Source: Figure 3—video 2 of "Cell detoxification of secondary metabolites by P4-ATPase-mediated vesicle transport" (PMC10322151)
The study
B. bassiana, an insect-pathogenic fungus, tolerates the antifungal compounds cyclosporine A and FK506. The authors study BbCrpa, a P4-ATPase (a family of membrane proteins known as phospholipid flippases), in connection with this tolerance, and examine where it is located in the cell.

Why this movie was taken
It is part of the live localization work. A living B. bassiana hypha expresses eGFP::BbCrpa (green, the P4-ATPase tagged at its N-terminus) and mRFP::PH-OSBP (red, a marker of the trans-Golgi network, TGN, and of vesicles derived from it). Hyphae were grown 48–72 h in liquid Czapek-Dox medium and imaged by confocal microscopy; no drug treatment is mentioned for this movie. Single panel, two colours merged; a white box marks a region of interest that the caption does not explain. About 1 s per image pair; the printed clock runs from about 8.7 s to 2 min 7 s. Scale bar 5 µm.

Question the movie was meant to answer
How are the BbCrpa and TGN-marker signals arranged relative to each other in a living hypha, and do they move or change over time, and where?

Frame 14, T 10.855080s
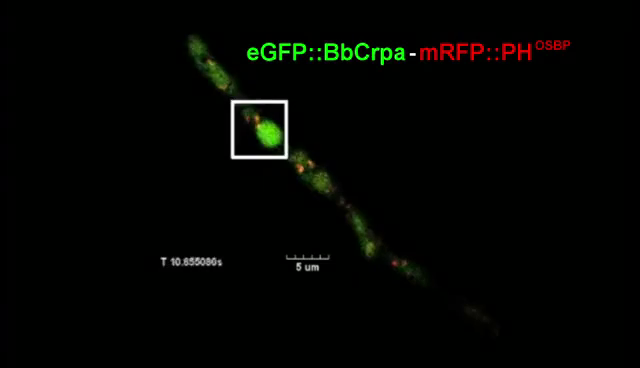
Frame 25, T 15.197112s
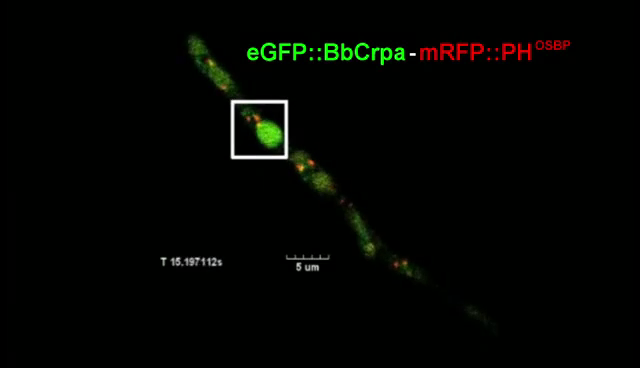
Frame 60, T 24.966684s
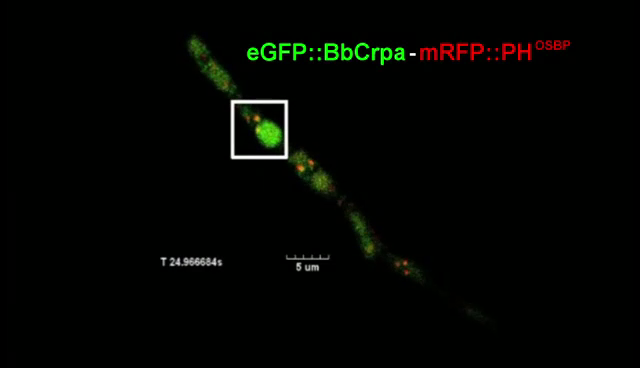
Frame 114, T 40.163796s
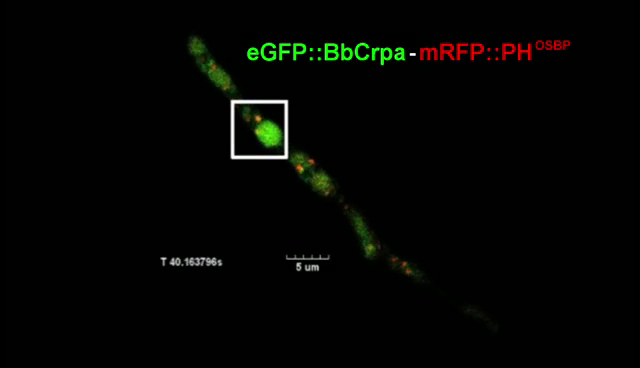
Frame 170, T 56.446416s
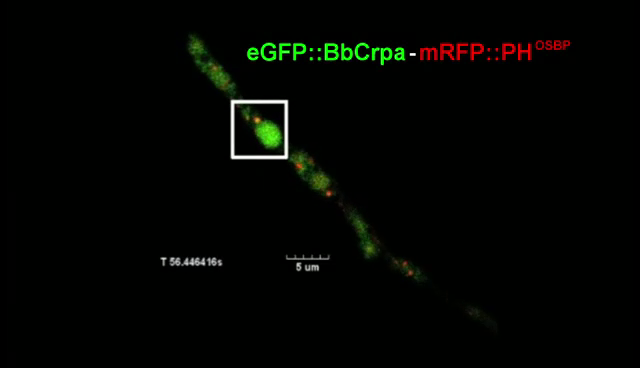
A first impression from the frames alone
Puncta appear to engage the filled body one after another, as if queued. Seen: the rim punctum slides along the flank at about 25 s and is lost with both signals near 56 s. Its neighbour reaches the body's end near 44.5 s, stays for about a minute, jumps onto the rim between 1 min 44 s and 1 min 45 s, and weakens in the last two scans. The dimmer third punctum fades in place and does not take the vacated site. The two main net displacements are toward or along the body. Inference: one end of the body may be a preferred docking site used serially by late Golgi elements or carriers, with a long tethered stay before a quick final step. Known: homotypic fusion and vacuole protein sorting (HOPS)-type tethers hold carriers at vacuoles before fusion, but neither the tether nor fusion is shown here. Only two puncta are involved, and focus drift or crowding in a narrow hypha could produce the same order.

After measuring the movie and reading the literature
Dots reach the vacuole; no queue shown
In one living fungal thread, two Golgi-marker dots were seen at the same end of one vacuole, one there from the start and one arriving by a sudden half-micron hop, but they used different spots and the second did not come closer when the first left, so a queue for one docking site is not supported.

The boxed body is, by the paper's stills, a vacuole filled with eGFP::BbCrpa. At one end lies a pocket of cytoplasm with three TGN-marker puncta. I reduced the film to 97 scans and followed each punctum against an ellipse fitted to the vacuole.

Tests that would settle the claim, such as z-stacks, a membrane marker or tether mutants, cannot be run here. The one that could be, whether the neighbour approaches when the first punctum leaves, came out against a queue at 3 of 3 events.

Two movements are real. The rim punctum slides 0.43 µm along the flank at about 25 s, and its neighbour hops 0.46 µm onto the rim at about 106 s while the vacuole stays still. Elsewhere in the hypha such steps are rare: 0 of 527 in long tracks, or 2 of 549 under looser linking. Other landmarks are softer. The neighbour does not arrive at 44.5 s but drifts closer over 35 s, hovers with its centre about 0.55 µm from the edge, then backs off slightly before hopping. The first punctum drops at 56-57 s, returns dimly and displaced at 59 s, then fades, as a punctum leaving the focal plane could. The late weakening rests on one or two scans.

The two puncta use spots about 0.5 µm apart, the vacancies last 80 and 45 s, and the third never advances. On the dimmer neighbouring body one rim punctum stays while a second appears elsewhere. One result leans the other way: as the first punctum was lost, the neighbour shifted 0.20 µm sideways, more than at 97% of times, though not closer. A shared local movement would explain it, but full independence is not proven.

Hovering and rim arrival recur in video 1, where one punctum hovers about 1 µm away for about 80 s, reaches the rim over 30 s and slides there for about 70 s. A weak earlier rim signal near that angle is too faint to count as a predecessor, yet cannot be dismissed. So the pattern is 2 of 2 watched arrivals, and the queue 0 of 1 further movies.

Figure 3L already shows this sequence at 11 s spacing and reads it as transport into the vacuole; no order or dwell is analysed. Long-lived, vacuole-attached endosomes that may deliver by kiss-and-run are described in yeast. Uncoordinated arrival in a crowded pocket is most likely; cause, attachment and fusion remain untested.

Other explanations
1. P1 leaves the focal plane (about 50% for its loss). For: its signal returns displaced outward before fading, and P2 shifts at the same moment, as a local movement would give. Against: body area and green stable, P2 stays bright, so global focus drift is excluded.
2. Serial use of one docking site with a long tethered stay (about 8%). For: same end, two puncta in order, final hop; P2's sideways shift at P1's loss; early weak rim signal in video 1. Against: sites 0.5 µm apart; vacancies of 80 s (after the slide) and about 45 s (after the loss); P2 recedes before its hop; P3 never advances; P1's arrival not seen; 0 of 3 approach responses.
3. Fusion with the vacuole (about 20% for P1; not testable for P2). For: green and red fall in the same scans. Against: partial return; no measurable gain in body green, which is near its display ceiling; P2 still visible in the last scan.
4. Golgi maturation with loss of the lipid signal in place (about 20% for P1, more likely for P3). For: P1's gradual decline before the step. Against: P1 green is lost too.
5. Bleaching. Body red 90 to 75 over the movie, too slow for P1's step.
6. Splicing or compression. Extra frames are repeats and early frames blurred; neither makes one punctum hop beside a fixed body.

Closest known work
Nearest opened: PMC7338053, yeast: prevacuolar endosomes are long-lived, typically attached to the vacuole, and apparently deliver cargo by repeated kiss-and-run events. Same: puncta staying at a vacuole without disappearing. Differs: yeast, Vps8 marker, no hovering-then-hop. Left as new: only a measured hover and rim arrival for two puncta in B. bassiana.
PMC10322151 (source, opened): same box and same end result, claimed as entry into the vacuole; no timing or queue.
PMC6703704 (opened): yeast TGN compartments appear and disappear within a few minutes. Same: puncta fading in place. Differs: no vacuole docking in the passages read.
PMC10124863 (opened): Neurospora prevacuolar compartments, 1-3 µm; passages read do not treat docking.
PMC7560216 (abstract only): HOPS tethering of AP-3 vesicles precedes uncoating; other carrier, no serial site.
PMC5927470 (abstract only): actin patches as preferred fusion sites on the Coxiella vacuole, in animal cells.
PMC5765772 could not be opened.

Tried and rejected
Hop as tracking noise: 0 of 527 steps under the first linking limit; because that limit could hide large steps, it was relaxed, giving 2 of 549 at the dim threshold and 0 of 389 at the brighter one, so 'unique' was withdrawn. Body motion as cause of the hop: centroid stable. Discrete arrival at 44.5 s: gradual drift instead. P2 answering P1's departure: no approach at 0 of 3 events, but one sideways shift at the 97th percentile, so the first draft's 'neither moved' was withdrawn. First edge estimate was contaminated by P2 and redone by ellipse. Serial order in video 1: only a weak, intermittent early rim signal. First crop missed the hypha.

